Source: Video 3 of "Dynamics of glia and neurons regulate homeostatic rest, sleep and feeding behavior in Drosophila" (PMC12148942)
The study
The authors use two-photon calcium imaging over many hours in head-fixed Drosophila walking on an air-supported ball in virtual reality, to study glia and sleep-related neurons in relation to activity, rest, sleep and feeding.

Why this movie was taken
It is one of six long recordings (fly 3) of ensheathing glia around the ellipsoid body (EB) and fan-shaped body (FB). Female fly, jGCaMP8m (calcium sensor, brighter when calcium rises) driven by 56F03-GAL4. Clock at top (h:min:s), about 31 h. Left: raw imaging data in false colour, each image a 1 s average (60 frames), recorded about every 1 min; EB and FB are not labelled in the image. The arc on the ring is the stripe's orientation relative to the fly (blue by day, gray by night; head up, abdomen down). Right: infrared side view of the fly, with an automatic behaviour label. Bottom: whole-recording plots of ball velocity (mm/s), seven behaviour classes and ΔF/F (EB green, FB blue); gray shading appears to mark the 12 h night. An automated feeder typically gives food every 4 h for 2 min. No scale bar.

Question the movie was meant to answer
How does calcium in these glia vary over day and night, and does it relate to what the fly is doing?

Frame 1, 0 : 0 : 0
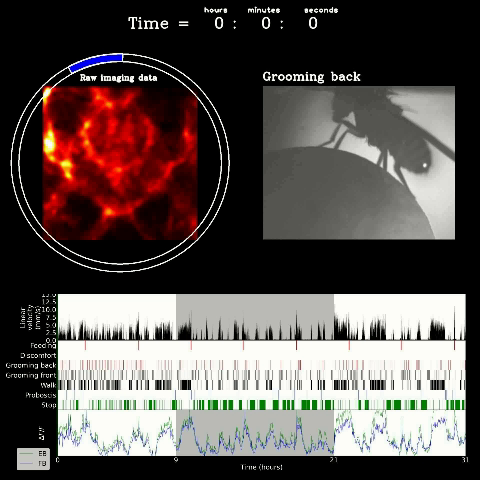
Ensheathing glia are flat cells whose processes line the borders of neuropil compartments in the fly brain, separating them from neighbouring compartments and tracts. Here they surround the ellipsoid body, a centre for heading and navigation, and the fan-shaped body, which is implicated in navigation and sleep control. In other work, ensheathing glia clear transmitter and influence sleep, so their calcium could track neural activity, metabolic load or sleep need. The recording follows jGCaMP8m through day and night while the fly walks, rests, grooms and feeds.

The glia now outline a rounded compartment, probably the ellipsoid body, within a wider lower boundary that probably belongs to the fan-shaped body. Their signal is strongest along these sheaths and weaker inside, with dark areas between. The brightest patches, at one lateral edge, could reflect higher calcium or simply more glial membrane and sensor; one raw image cannot separate these.

It is day, and the fly is classified as grooming its back. ΔF/F starts at an intermediate level. The full traces already show both regions rising and falling together over hours, often high during sustained walking and low during long stops. That is a correlation, and does not show whether movement, arousal or time awake drives the glia.

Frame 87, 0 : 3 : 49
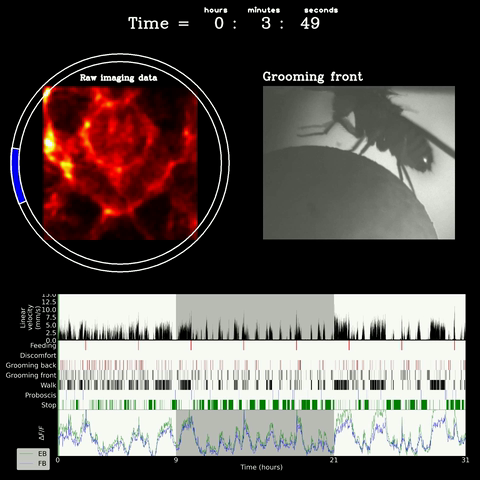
The ensheathing glia hold their calcium nearly steady for almost four minutes while the fly switches between short walks and front grooming, now with its forelegs lifted off the ball and held out together. The sheath around the probable ellipsoid body and the lower boundary keep the same pattern, with only small fluctuations. This suggests that glial calcium does not reset with each motor act and fits the slow, hours-long swings in the traces. jGCaMP8m is a fast sensor (PMC10060165), so it should not itself cause this slowness, but one-second samples refreshed about every 35 s could miss brief transients.

The stripe moves from near the front to the fly's side, so its heading relative to the stripe has changed. In other work, a bump of neuronal activity shifts around the ellipsoid body with heading; no matching bright sector travels around the glial ring here. The lateral bright patches also persist, which makes dense membrane or sensor, or a sustained calcium difference, likelier than a brief calcium event.

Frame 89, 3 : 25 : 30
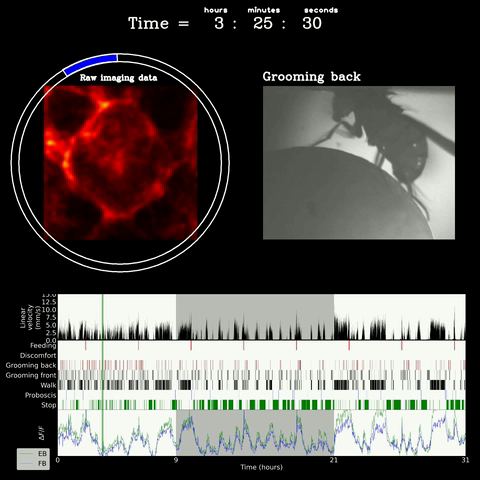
The ensheathing glia are now near one of the lowest calcium levels of the day, although the fly is awake and grooming its abdomen with its hindlegs. The traces pass through two high periods on the way. Both regions peak at about 0.8 to 0.9 h with a walking bout and no meal, dip as the fly stops around 1.4 h, and climb again with a walk before the first feeding, at about 2.1 h. A brief, sharper spike in both regions accompanies that meal. Calcium then declines together around the ellipsoid and fan-shaped bodies over roughly an hour, as walking gives way to shorter bouts mixed with stops and grooming. Low glial calcium is therefore not confined to night or immobility. A slow signal, such as accumulated activity or metabolic demand, could explain the two climbs, since neither needs food, while feeding or the arousal around it may add the short spike.

The sheaths are dimmer, consistent with the traces, but the separate inner ring has merged into a wider outline. The glia are unlikely to have remodelled so much in three hours; the brain or focal plane probably shifted, so local brightness differences are weak evidence. The lateral patches are fainter too, which the same shift could produce, so it need not mean that calcium fell there.

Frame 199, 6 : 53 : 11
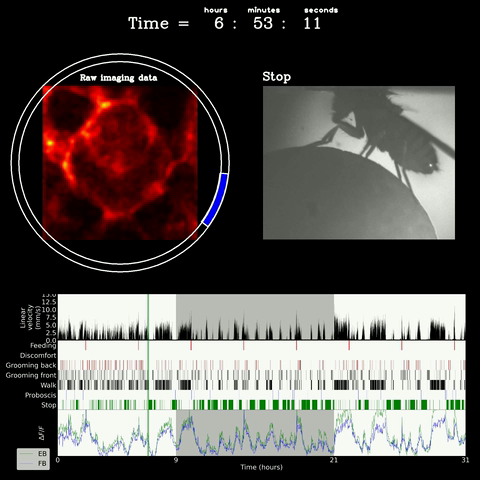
The glia have passed through two further calcium rises. ΔF/F climbs only partway in both regions by about 4.5 to 5 h, during patchy walking, then drops back to the floor near 5.2 h as the fly stops. It rises again with renewed walking and reaches a brief, sharp peak at the second feeding, at about 6.1 h. Calcium has since dropped, recovered a little with a short walk near 6.7 h, and is now falling steeply as the fly stands still with its legs on the ball. The latest fall begins while the fly is still walking and grooming, so this immobility cannot have started it. A glial signal that follows recent neural activity or metabolic load would fit, but the sharp peak at the meal keeps food, or arousal around it, as an addition.

This pause has lasted only about half a minute since front grooming, so the posture alone does not show sleep.

The inner ring became distinct again about two and a half minutes after the last note and blurred again a minute later. Such flicker supports a shift of brain or focus rather than remodelling. The lateral patches are brighter again in the same places, as dense membrane or sensor would be.

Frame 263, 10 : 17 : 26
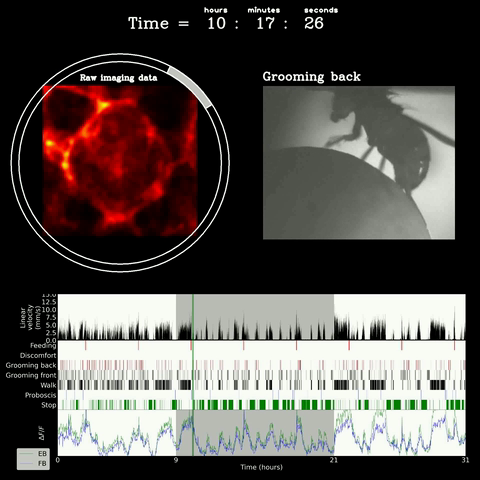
The glia have passed through two more calcium cycles and are just past a high level more than an hour into the night, so darkness alone does not keep them low. ΔF/F bottoms during the stops between about 6.9 and 7.4 h, climbs through sustained walking to a peak at about 8.5 h, and drops as the fly stops shortly before lights-off. It then climbs again in the dark with another long walk and starts to fall soon after that walk ends, at about the time of the meal.

The first of these rises includes no feeding, and the second is well underway before the meal at about 10 h. Food is therefore not needed for the climb, which weakens that alternative, though it may add to the brief sharp peak around the meal. Slow build-up from neural activity or metabolic load while the fly is active fits better, but arousal is not excluded.

The sheaths are modestly brighter in the same pattern while the fly, abdomen curled, grooms with its hindlegs. The pause in my last note had broken within a minute into stepping and grooming.

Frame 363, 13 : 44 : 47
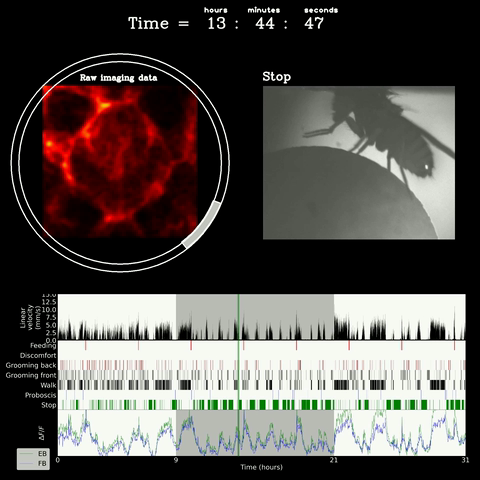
The ensheathing glia have come down from their early-night high and now run through smaller, quicker calcium cycles. ΔF/F drops in both regions over less than an hour after the meal at about 10 h, then makes several modest peaks, roughly one an hour, each near a short burst of walking and separated by lows during stops. The longer walks earlier gave larger, broader peaks, as expected if calcium builds up with activity and declines in rest. A circadian influence on peak size, or brief arousal, remains possible.

When the fly went from grooming and walking to standing within minutes of the last note, the sheaths stayed bright, so the decline is slower than the behavioural switch.

The sheaths are now somewhat dimmer in the same pattern, with ΔF/F slipping from its latest small peak. Many of these stops probably include sleep, since flies immobile for five minutes are usually scored asleep. This one has just begun, with the forelegs lifted, so sleep is not established.

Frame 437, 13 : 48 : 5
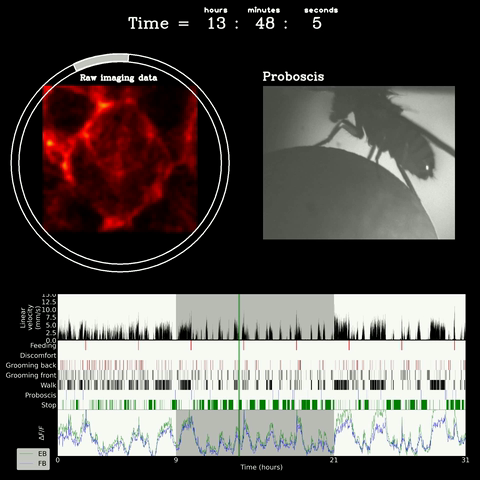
The ensheathing glia hold nearly the same calcium level, perhaps slightly lower, while the fly goes through front grooming, hindleg grooming, a brief walk, a stop and now a movement classed as proboscis extension. The sheath pattern persists through all of these, which again suggests that glial calcium follows a slower history than individual motor acts. The stop in my last note gave way to grooming within about half a minute, so it was not sleep by the five-minute criterion.

Proboscis extensions also occur during sleep in other work, where they have been linked to waste clearance. This one comes within about a minute of walking, so it more likely belongs to wakefulness or settling down. No meal is scored now; the next comes roughly 20 minutes later.

The faint inner ring and lower sheath change slightly as the imaged field shifts. Proboscis muscles can move the brain, so this is probably displacement rather than a local calcium change.

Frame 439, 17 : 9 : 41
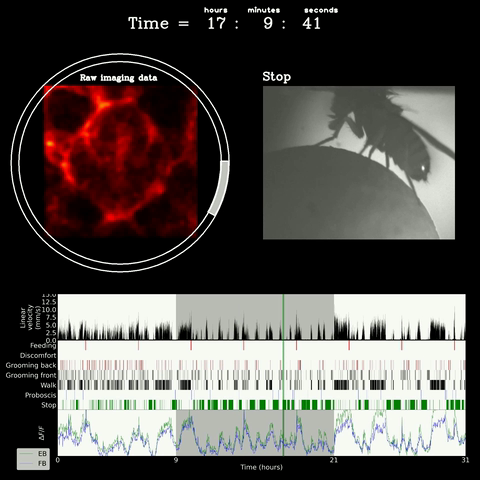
The ensheathing glia complete three more night-time calcium cycles, add a smaller fourth peak just before now, and are declining through a low to intermediate level. ΔF/F jumps in both regions around the meal at about 14 h, falls over tens of minutes, then peaks near 15.2, 16.2 and 17 h. These later peaks accompany walking bouts without meals, and calcium drops as stops take over. This repeats the build-up with activity and slower decline in rest, probably reflecting neural activity or metabolic load.

The meal-time peak is taller and sharper than these. Ball speed also spikes around the meal, so feeding, arousal or a burst of vigorous movement probably adds to it; brain movement during feeding could also contribute.

The fly now stands with its legs on the ball, and the behaviour trace places the start of this stop about five minutes ago, so sleep is possible but not established. The sheaths keep similar brightness. The clearer ring around the probable ellipsoid body and the central band are more likely a shift in focus than remodelling or local calcium change.

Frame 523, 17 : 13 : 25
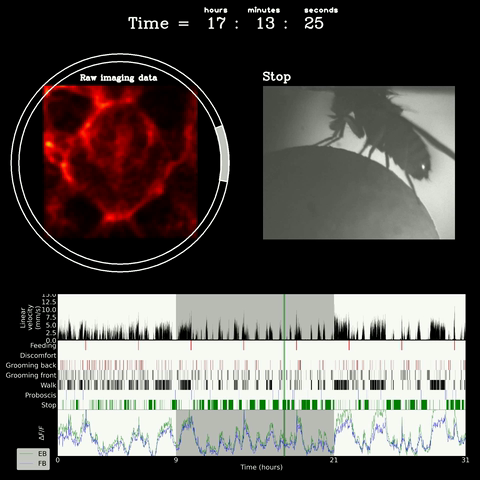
The ensheathing glia hold their calcium nearly constant over almost four minutes in which the fly is scored as stopped at every moment seen. The sheaths around the probable ellipsoid body and the lower boundary keep their pattern, with brightness varying no more than between neighbouring images. ΔF/F stays low to intermediate in both regions and eases down only slowly after the small peak near 17 h. Early rest therefore brings no abrupt drop, as expected if the glia follow an activity-related signal that decays over tens of minutes, although four minutes is too short to distinguish slow decline from a plateau.

The fly is quiet but not perfectly still: its forelegs shift slightly on the ball, and the stripe drifts backward, then forward past its starting position. Small leg adjustments or passive ball drift could cause this. No bright glial sector follows the stripe's movement. The behaviour trace shows this stop beginning several minutes before these images, so the fly has probably now passed the usual five-minute criterion for sleep, but arousal threshold is untested and sleep remains an inference.

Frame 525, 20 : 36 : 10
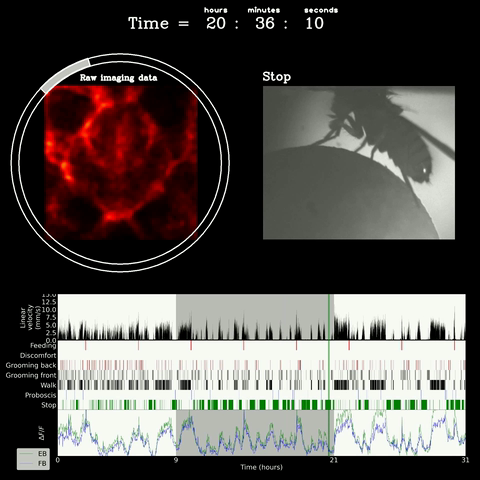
The ensheathing glia go through one large calcium cycle and several small ones, then fall almost to their floor as the fly rests late in the night. After a small peak near 17.7 h, ΔF/F jumps in both regions at the meal at about 18.1 h, stays elevated through walking and back grooming, then drops to near the floor by 19 h as stops take over. Three short walking bouts, near 19.2, 19.8 and 20.2 h, each bring only a small peak. This strengthens the link between peak size and the amount of recent activity, although the meal again coincides with the larger rise.

The present stop appears on the behaviour trace as a block already lasting about twenty minutes, so the fly probably meets the five-minute sleep criterion, although arousal threshold is untested. Low calcium could reflect reduced neural or metabolic load, or falling sleep need. Similar troughs while the fly was awake by day argue against a simple sleep-state signal.

The sheaths in the single images are no dimmer than at the last note although ΔF/F is lower, so raw brightness, which shifts with focus, is a poor guide to such modest differences.

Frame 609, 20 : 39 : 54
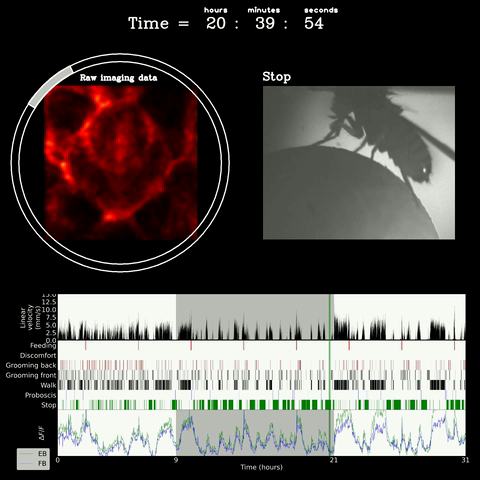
The ensheathing glia stay near their calcium floor while the fly remains at rest, so they have probably reached a plateau after the earlier decline. ΔF/F is low in both regions, and the sheaths around the probable ellipsoid body and the lower boundary keep their pattern, varying no more than between neighbouring images. Four minutes is short against the tens of minutes these glia take to fall, so a slow residual decline cannot be excluded.

The fly holds essentially the same posture, legs on the ball, and is scored as stopped at every moment seen. These four minutes extend a block already many minutes long, which strengthens the case for sleep by the five-minute criterion, though arousal threshold remains untested. The stripe still wanders slightly back and forth without visible stepping, probably from tiny leg adjustments or passive ball drift. No local glial signal follows it, which again favours a shared, slow signal over heading-related activity.

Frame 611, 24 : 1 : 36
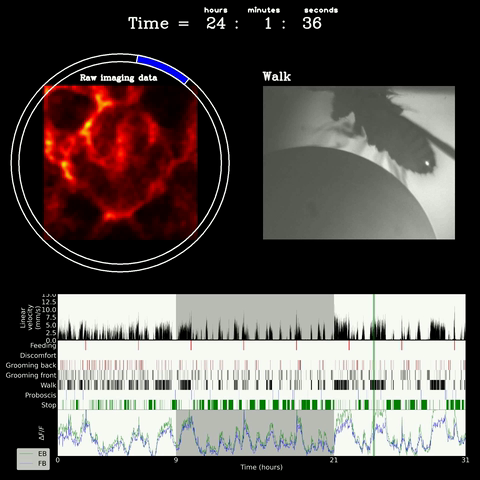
The ensheathing glia leave their night-time floor, complete one large calcium cycle and a small one, and are now climbing through another large one. ΔF/F rises steeply in both regions at lights-on, as the fly begins a long walk, and is already high before the meal near 22 h. The walk ends around that meal, and calcium then falls over about 45 minutes as short bouts, grooming and stops take over, despite continued daylight. A short walk near 23.2 h brings a small peak. The present climb accompanies another sustained walk, about twenty minutes old, with no meal since 22 h. Light may have triggered the first walk, but neither light nor food alone explains both large rises; activity-linked neural or metabolic load still fits, with arousal the main alternative.

The fly's legs blur in stride, and the sheaths are clearly brighter in the same pattern, by nearly 40% around the probable ellipsoid body and about 20% along the lower boundary. This matches the larger ellipsoid-body signal during these walks, so the two regions share timing but not amplitude, perhaps because local circuits load them differently, although focus may contribute.

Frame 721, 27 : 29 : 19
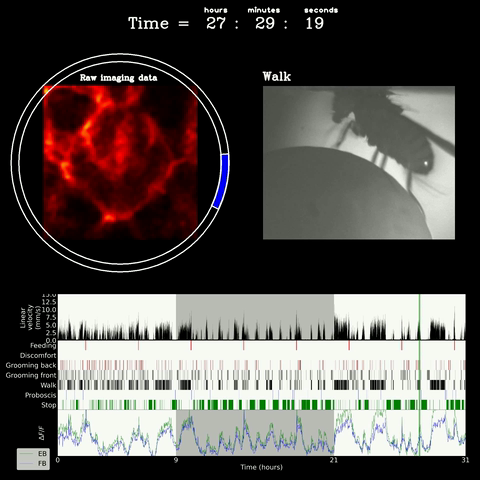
The ensheathing glia finish their large daytime calcium cycle, pass through smaller ones and are now near another modest peak. ΔF/F stays high in both regions through the long walk that lasts until about 25 h, with the ellipsoid-body trace at the top of its plot, then falls steeply as a stop-rich hour begins, well before lights-off. Sustained rest by day therefore lowers glial calcium much as it does at night, which fits an activity-linked load better than clock time or light. The meal near 26 h brings a tall but narrow spike that is mostly gone within about ten minutes. Little walking precedes it, so feeding, arousal or brain movement probably adds a fast component on top of the slow one. Another small peak follows near 26.7 h, with short bouts of walking and grooming.

Shortly after my last note, the fly broke its walk for brief pauses and some twenty seconds of grooming, yet the sheaths stayed bright. Such interruptions are evidently too short to discharge the signal. Now the fly steps again after standing within the previous minute, and the sheaths show no immediate jump. They are modestly dimmer in the same pattern, as expected if short walking bouts build up less calcium; arousal remains an alternative.

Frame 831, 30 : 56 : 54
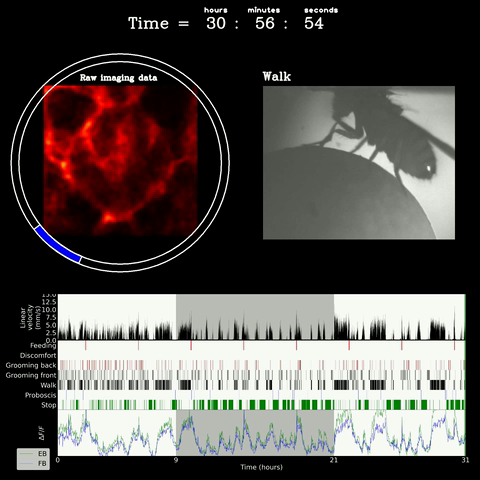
The ensheathing glia pass through one last large calcium cycle and end the recording at an intermediate level close to where they began. ΔF/F falls during stops after the small peak, then climbs steeply in both regions with a walk from a little after 28 h to about 29.4 h. It rises before any meal and reaches higher around the ellipsoid body, where the trace runs off the top of its plot, as in the earlier walks of this day. It drops within about a quarter of an hour as stops take over, then spikes briefly around the meal near 30 h, when ball speed also jumps, so feeding, arousal, vigorous movement or brain motion probably adds a short component. After a low near 30.5 h it has crept up again.

The fly now alternates walking with back grooming within minutes, and the stripe swings from front-side to behind it, yet the slightly dimmer sheaths keep their pattern and no bright sector follows.

Across the recording, large rises follow sustained activity and falls follow rest, by day and night. This suggests that the glia register accumulated neural or metabolic load, but one fly's correlations cannot exclude arousal or show that the signal promotes sleep.

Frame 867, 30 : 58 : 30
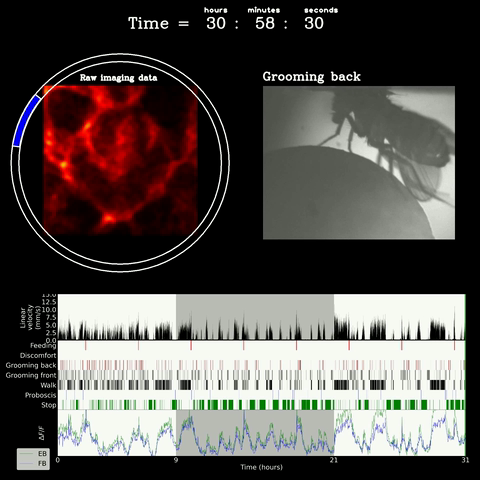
The ensheathing glia show no clear calcium change in these last minute and a half of the recording, although the fly passes rapidly from walking to front grooming, back grooming, a brief walk and back grooming again. It ends with its abdomen raised and its hindlegs sweeping a wing downward. The sheaths around the probable ellipsoid body and along the lower boundary keep their pattern, and the small brightness differences are no larger than those between neighbouring images. The glia therefore probably continue to reflect activity over the preceding tens of minutes, without resetting at each switch between motor programs.

The stripe swings from behind the fly to the front, then back toward its side, and again no bright glial sector follows. Across all the images shown, the glial ring has no detectable component that turns with the stripe, although a sector only a tenth brighter would have stood out. With one image about every 35 s, this argues against a glial copy of the heading bump of any size, but not against weaker or very local signals.

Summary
Ensheathing glia wrap neuropil compartments, here the ellipsoid and fan-shaped bodies, where they are placed to sense the activity and metabolic load of nearby neurons. In this fly their calcium rises and falls together in both regions over tens of minutes to hours. By day it peaks near 0.9 h and 2 h, sinks by 3.1 h while the fly is awake and grooming, recovers partway before a stop near 5.2 h, and peaks again near 6 h and 8.5 h, with a trough during the stops around 7 h. A dark-phase walk carries it high again until about 10 h. Smaller, quicker cycles then follow short walks through the night, with taller peaks at the meals near 14 and 18 h, and calcium is near its floor during the long stop around 20.6 h. Large cycles return with sustained walks from 21, 23.7 and 28.3 h, each falling as stops take over. Switches between motor acts within minutes leave the sheaths nearly unchanged, so the glia probably integrate recent activity. The sheaths keep their pattern apart from shifts in focus.

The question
Partly answered. The whole-recording traces show glial calcium high after sustained walking and low after long stops, by day and by night. A leaky average of ball speed with a time constant of roughly 20 to 25 minutes matches the fan-shaped-body trace better (correlation about 0.83) than speed at the same moment (about 0.57). The recordings of flies 1 and 4 behave similarly, fly 6 more weakly. Single images are weaker evidence because focus shifts: sheaths brighten at 10:17 (night) and 24:01 (day), but those at 20:36 are no dimmer than at 17:09 although ΔF/F is lower. Calcium follows recent history more than the momentary behaviour: it is still fairly high during grooming at 10:17 and low during grooming at 3:25. One fly over 31 h cannot establish a circadian rhythm, separate neural load from arousal, or show that calcium drives sleep. Sleep itself is inferred only from immobility.

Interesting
First, the ellipsoid-body signal exceeds the fan-shaped-body signal most clearly during the walks from 21, 23.7 and 28.3 h, where its trace reaches the top of the plot, so the gap is a minimum. Local circuits may load their glia differently. Fly 4 shows a strong difference and fly 1 hardly any. Confidence is moderate, because focus or background could contribute; imaging with a calcium-insensitive second fluorophore and recording local neurons together would test this.

Second, nearly every meal, including the one near 26 h, coincides with a brief sharp peak on top of the slow cycles; at 22 h the signal was already too high to tell. Feeding or arousal may recruit a faster pathway. Confidence is low, because feeding moves the brain and ball speed also jumps at most meals; faster, motion-corrected imaging with food, water and empty-feeder presentations would help.

Third, calcium falls between about 2.4 and 3.1 h despite short walks and frequent grooming. Build-up may need sustained locomotion, with grooming adding little. Confidence is moderate to low; fitting charge and decay rates separately for each behaviour across flies, then imposing walks of set duration, would test it.

